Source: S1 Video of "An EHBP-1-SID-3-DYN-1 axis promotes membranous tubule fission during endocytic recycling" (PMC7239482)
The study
The authors examine how cargo taken up by endocytosis is returned to the basolateral surface of intestinal cells in living C. elegans. They compare wild-type worms with worms lacking candidate recycling regulators, including the tyrosine kinase SID-3.

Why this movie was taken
It is the wild-type reference for live endosome dynamics; a companion movie shows a sid-3 mutant. The intestinal cells co-express hTAC-GFP (green), a recycling cargo protein (human IL-2 receptor alpha chain) that marks endosomes, and DYN-1-mCherry (red), the worm dynamin, a large GTPase. Yellow means the two signals overlap. Single panel, live spinning-disc confocal, worm immobilised with levamisole. One frame per 0.7 s for 48.3 s (70 frames). No clock or scale bar is visible in the frames supplied. The caption says young adult, whereas the methods say L3 larvae for this type of imaging; the focal plane is not stated.

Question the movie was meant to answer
How do the hTAC-GFP-labelled structures behave over time in a wild-type intestinal cell, and where is DYN-1 relative to them?

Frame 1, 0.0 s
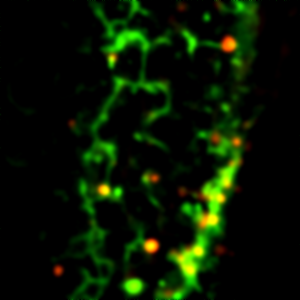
The intestinal epithelial cell constantly internalises patches of its basolateral membrane and returns much of the cargo to the surface. hTAC, a transmembrane protein generally taken up without clathrin in worm intestine, passes through early endosomes into tubular recycling endosomes. From other work, motors and membrane-bending proteins draw these tubules out, and scission factors cut them into carriers bound for the plasma membrane. Dynamin assembles as a collar around narrow membrane necks and uses GTP to sever them, so DYN-1 could act at endocytic pits, on recycling tubules, or both. The movie asks whether wild-type tubules extend, branch, fuse or break, and where DYN-1 sits as they do.

At the start, hTAC occupies an extended endosomal system: thin branched tubules, some forming loops, join thicker swellings, alongside separate round bodies. DYN-1 does not coat this network evenly; it concentrates in discrete puncta, several beside tubules or at their ends, including a large one at the tip of a thin process. Both proteins are dense along one edge, probably the cell margin or membrane close to it, though the unstated focal plane leaves this uncertain. Contact in one frame cannot show that DYN-1 is cutting anything; some large double-labelled bodies might instead be endosomes or lysosome-related organelles.

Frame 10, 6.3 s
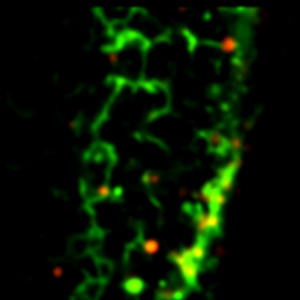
A small hTAC-carrying element leaves a DYN-1 punctum beneath the thick upper tubule and joins, or at least docks at, the next tubule within about 2 s. At the start it lies against the punctum. By 1.4 s it has separated and crossed most of the gap, and from 2.8 s it is no longer distinct, while the recipient tubule's end now projects further toward the side where it arrived. DYN-1 stays behind. This fits dynamin-assisted release followed by transfer between endosomes, probably motor-driven, but no neck is seen being cut, and a passing carrier could have overlapped a stationary DYN-1 site.

Lower in the cell, a double-labelled body drops in hTAC signal in one step between 3.5 and 4.2 s, as the thin process linking it to the neighbouring network brightens. Cargo could have moved into that process, but distant endosomes change in the same step, so a small jolt of the worm through the focal plane is at least as likely. The large DYN-1 bodies also lose about a third of their hTAC-channel signal over these 6 s while plain tubules lose almost none. That signal may partly be something that bleaches faster than hTAC-GFP, such as granule autofluorescence, rather than departing cargo. Most tubules, including the one ending at the large DYN-1 punctum, persist, so DYN-1 contact alone does not mean imminent scission.

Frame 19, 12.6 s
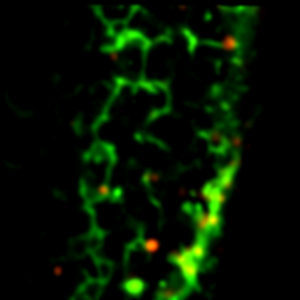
The recycling network mostly holds its shape over these 6 s, so wild-type tubules can be stable for seconds while short stretches remodel. The clearest change is at the recipient tubule: the extra projection that appeared after the small hTAC element arrived is still present at 7.0 s, fades from about 8.4 s, and leaves only a faint stub by 12.6 s, while the bright junction behind it stays. The arriving membrane was probably drawn into the tubule, which would favour fusion over brief docking. hTAC spreading along the membrane, or the tip leaving focus, could look the same, and no separate carrier is seen departing.

The tubule ending at the large DYN-1 punctum remains intact, as does the thin bridge between the two upper tubules. These persistent DYN-1 sites therefore do not coincide with visible breakage here. The puncta shift slightly together relative to hTAC, which suggests channel drift rather than dynamin movement.

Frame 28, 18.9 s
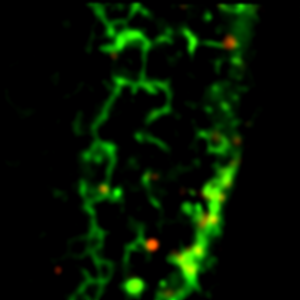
The recycling network stays in place for another 6 s, with change limited to how cargo is spread inside tubule ends. At the free end of the hooked tubule, hTAC starts as a compact swelling with a trace of DYN-1 signal. At 16.8 s hTAC is spread most evenly toward the tip, and by 18.9 s it is partly gathered again. The tip itself does not clearly advance, so cargo probably shifted within the end rather than the membrane growing; it neither visibly reaches the separate tubule below nor releases a carrier. A small tilt through the focal plane could look similar. The DYN-1 trace weakens as DYN-1 signal fades across the cell, so it need not mean dynamin leaving.

The thin hTAC process beside a weak DYN-1 punctum in the middle of the cell holds its length, including its very faint far end. The bridge between the two upper tubules and the process ending at the large DYN-1 punctum both persist. Stable DYN-1 association therefore continues without visible scission, consistent with dynamin held in reserve, or with these puncta being DYN-1-rich bodies rather than active collars.

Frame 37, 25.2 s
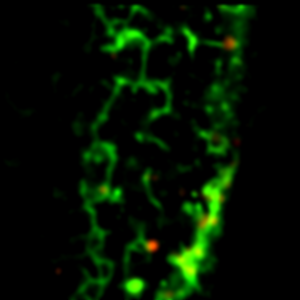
The recycling tubules redistribute cargo within a stable layout, while the section through the cell seems to shift. In the middle of the cell, the thin process beside the weak DYN-1 punctum begins as two hTAC-rich stretches joined by a faint segment. By 25.2 s that segment has brightened by about half while the far stretch has dimmed and the tip has stayed put. Cargo probably flowed along an existing tubule, so the earlier faint segment was not a completed break; a focus change could also reveal it.

The hooked tubule's end gathers back into a compact, brighter swelling at about 21-22 s and releases no visible carrier. Retraction under membrane tension would do this.

The cell margin next to the ring-shaped endosome loses about a third of its hTAC, beginning abruptly just after 18.9 s, as a faint hTAC patch below the upper network becomes clearer. Such separate changes at one moment suggest a slight movement of the worm relative to the focal plane rather than mass delivery of cargo.

DYN-1 stays at the large punctum, whose attached tubule remains traceable. Weaker DYN-1 puncta dim together, so bleaching or focus is likelier than coordinated dynamin release.

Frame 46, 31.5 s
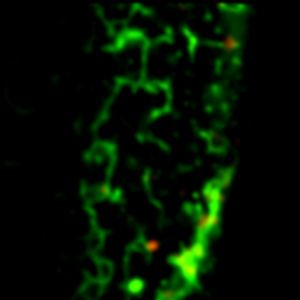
The recycling network keeps its layout for another 6 s, and the clearest changes are at the cell margin and in small endosomes rather than in tubule breakage. The ring-shaped hTAC endosome around a weak DYN-1 signal loses about half its signal on the side facing the margin, while its opposite side does not fade. The neighbouring margin dims too, so loss of focus is likelier than the ring opening.

A small bulb at the free end of the upper network's side branch and a spot below that network both gain hTAC. Cargo may be gathering there, or these deeper or shallower parts may be entering focus as the margin leaves it.

The hooked tubule shows a faint taper toward the short tubule below around 28-29 s, but this lasts only a frame or two and the two do not visibly join. The short tubule keeps its form, with a bright rounded end, a weaker neck and a dimmer far stretch, so no cargo movement along it is evident.

The DYN-1 punctum where the small hTAC element departed early on fades to near invisibility with no new carrier release. Other weak puncta dim as well, so bleaching or focus remains likelier than dynamin disassembly. The large DYN-1 punctum keeps its tubule, again showing association without visible scission.

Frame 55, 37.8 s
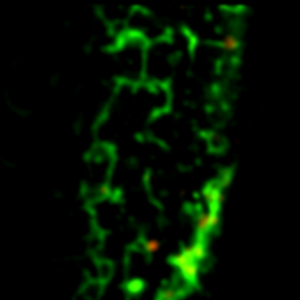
The recycling tubules hold their arrangement, and several connections at the edges of the section grow fainter without breaking. The process ending at the upper large DYN-1 punctum thins at the end away from DYN-1, where it meets a thick hTAC endosome, while the stretch beside DYN-1 stays bright. The upper part of the long tubule descending from the second network also fades. Narrowing tubules could look like this, but so could tilting out of focus, and neither site shows a gap or a released piece. The weakening at the punctum's process is not where DYN-1 sits, so it gives no support for cutting by that punctum.

The hooked tubule's tip varies slightly from frame to frame without a sustained extension and makes no visible junction. In the short tubule below, the rounded end remains linked to the far stretch through a neck at about a third of the end's brightness, so it has not divided. DYN-1 signal across the cell has by now fallen to roughly a fifth of its starting level, so the lack of a visible punctum there says little about dynamin.

The ring-shaped endosome stays faint on its margin-facing side. The large DYN-1 puncta keep their attached processes, again without visible cutting.

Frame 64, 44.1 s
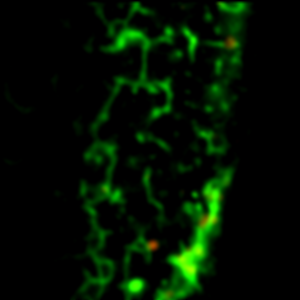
Small hTAC endosomes in the interior gain signal while the network's main connections hold. The spot within the diffuse hTAC patch below the upper network, already faintly visible, brightens by about half, and the bulb on the network's side branch and a short rod near the margin brighten too. Cargo could be gathering in each, but several separate interior structures brightening as the margin dims is more simply explained by the focal plane moving slowly relative to the cell.

The hooked tubule shows a brief taper at about 40.6 s that is mostly gone within a few frames, without joining its neighbour. Such short flickers cannot be told from noise, so they do not show a tip pulled out and released in cycles. In the short tubule below, hTAC still links the rounded end to the remaining stretch, consistent with one tubule with a narrow neck.

The margin-facing side of the ring-shaped endosome fades further and its opposite side does not, in line with the same focus change. The large DYN-1 puncta keep visible hTAC processes, though the upper one's process is now faint at the end away from DYN-1. There is still no visible scission.

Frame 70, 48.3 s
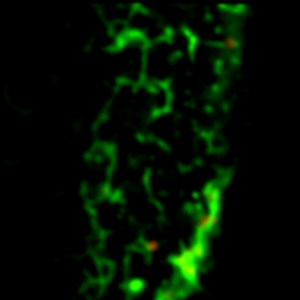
The recycling network ends the movie with its layout recognisable, but its outer connections are much fainter than its interior. The long tubule descending from the second network falls to its weakest near its upper end, where only a faint trace of hTAC joins the two parts. The margin beside the ring-shaped endosome now holds about a quarter of its starting hTAC, far below the roughly one-quarter loss across the whole cell, while interior elements have held or gained. Movement of the focal plane explains this pattern best; thinning of the long tubule remains possible, and completed division is not shown.

The hTAC element below the upper network looks like a short rod by 47-48 s, as it also did at times earlier, so it is probably one small elongated endosome coming into focus rather than a new tubule forming. The hooked tubule flickers out a brief taper at about 47 s without joining its neighbour, and the short tubule below keeps its neck.

The large DYN-1 puncta keep traceable hTAC processes to the end. DYN-1 signal has faded to about a seventh of its start, so its absence from the thinned tubule cannot exclude dynamin there. Over 48 s, wild-type recycling tubules appear durable with small changes; DYN-1 sits at selected sites, and the movie does not directly show it cutting them.

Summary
The intestinal cell returns internalised cargo to its basolateral surface through tubular endosomes. Here hTAC fills a branched network that largely kept its layout for 48.3 s. By about 3 s, a small hTAC element had left a DYN-1 punctum and apparently joined the next tubule; the projection it left there faded by 12.6 s, suggesting absorption. A thin process mid-cell, present from the start, filled in its faint segment between about 19 and 25 s, probably by cargo flowing along it. The hooked tubule's end gathered into a brighter, shorter swelling at 21-22 s; its later tapers lasted only a frame or two and never joined the neighbour. The short tubule below kept a narrow neck throughout. The cell margin beside the ring-shaped endosome, that ring's outer side and the upper part of a long tubule faded strongly, while interior spots brightened. This pattern, with abrupt steps near 4 and 19 s, points to a shifting focal plane. DYN-1 occupied puncta rather than coating tubules, and its total signal fell to about a seventh, mainly by bleaching.

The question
The movie answers this partly. The wild-type hTAC network is durable: the bridge between the upper tubules and the main branches persist from 0.0 to 48.3 s, with modest changes at ends and in small endosomes. Fine remodelling is less certain because focus changes mimic it. DYN-1 location is clear early on: at 0.0 s it forms discrete puncta beside tubules, at process ends and densely along the cell margin. After about 25 s, absence of DYN-1 signal means little. What DYN-1 does is not resolved. Only the departure at 0-3 s resembles dynamin-assisted release, and no neck is seen being cut. The large puncta show association without visible scission; the upper one's process thins later, but at the end away from DYN-1. One focal plane, and no mutant here, prevents comparison or a scission rate.

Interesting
1. The early hTAC element may be a carrier passed directly from a DYN-1 site to another endosome (0.0-12.6 s), rather than sent to the surface. The movement is clear; release by dynamin and true fusion are guesses. Faster z-stacks with acute dynamin inactivation, and photoactivating hTAC in the donor, would test this.

2. The hooked tubule shortened once, and its brief later tapers are no larger than frame-to-frame noise, so a searching or cycling tip is not established. In other work, intact actin and microtubules are both needed for the normal form of these intestinal tubules (PMC4894640), so either could set the tip's length. Three-dimensional imaging with labelled cytoskeleton would separate real retraction from tilt.

3. Large DYN-1 bodies lose hTAC-channel signal early, when plain tubules hardly fade. Part of their double label may be granule autofluorescence; worm gut granules fluoresce in both green and red (PMC12610399). Cargo leaving is the alternative. Their persistence in the DYN-1 channel is no evidence of special stability, because from 25 s they fade at about the same rate as the rest of the DYN-1 signal and began much brighter. Unlabelled worms, a GLO-1 marker and FRAP of DYN-1 would distinguish these.

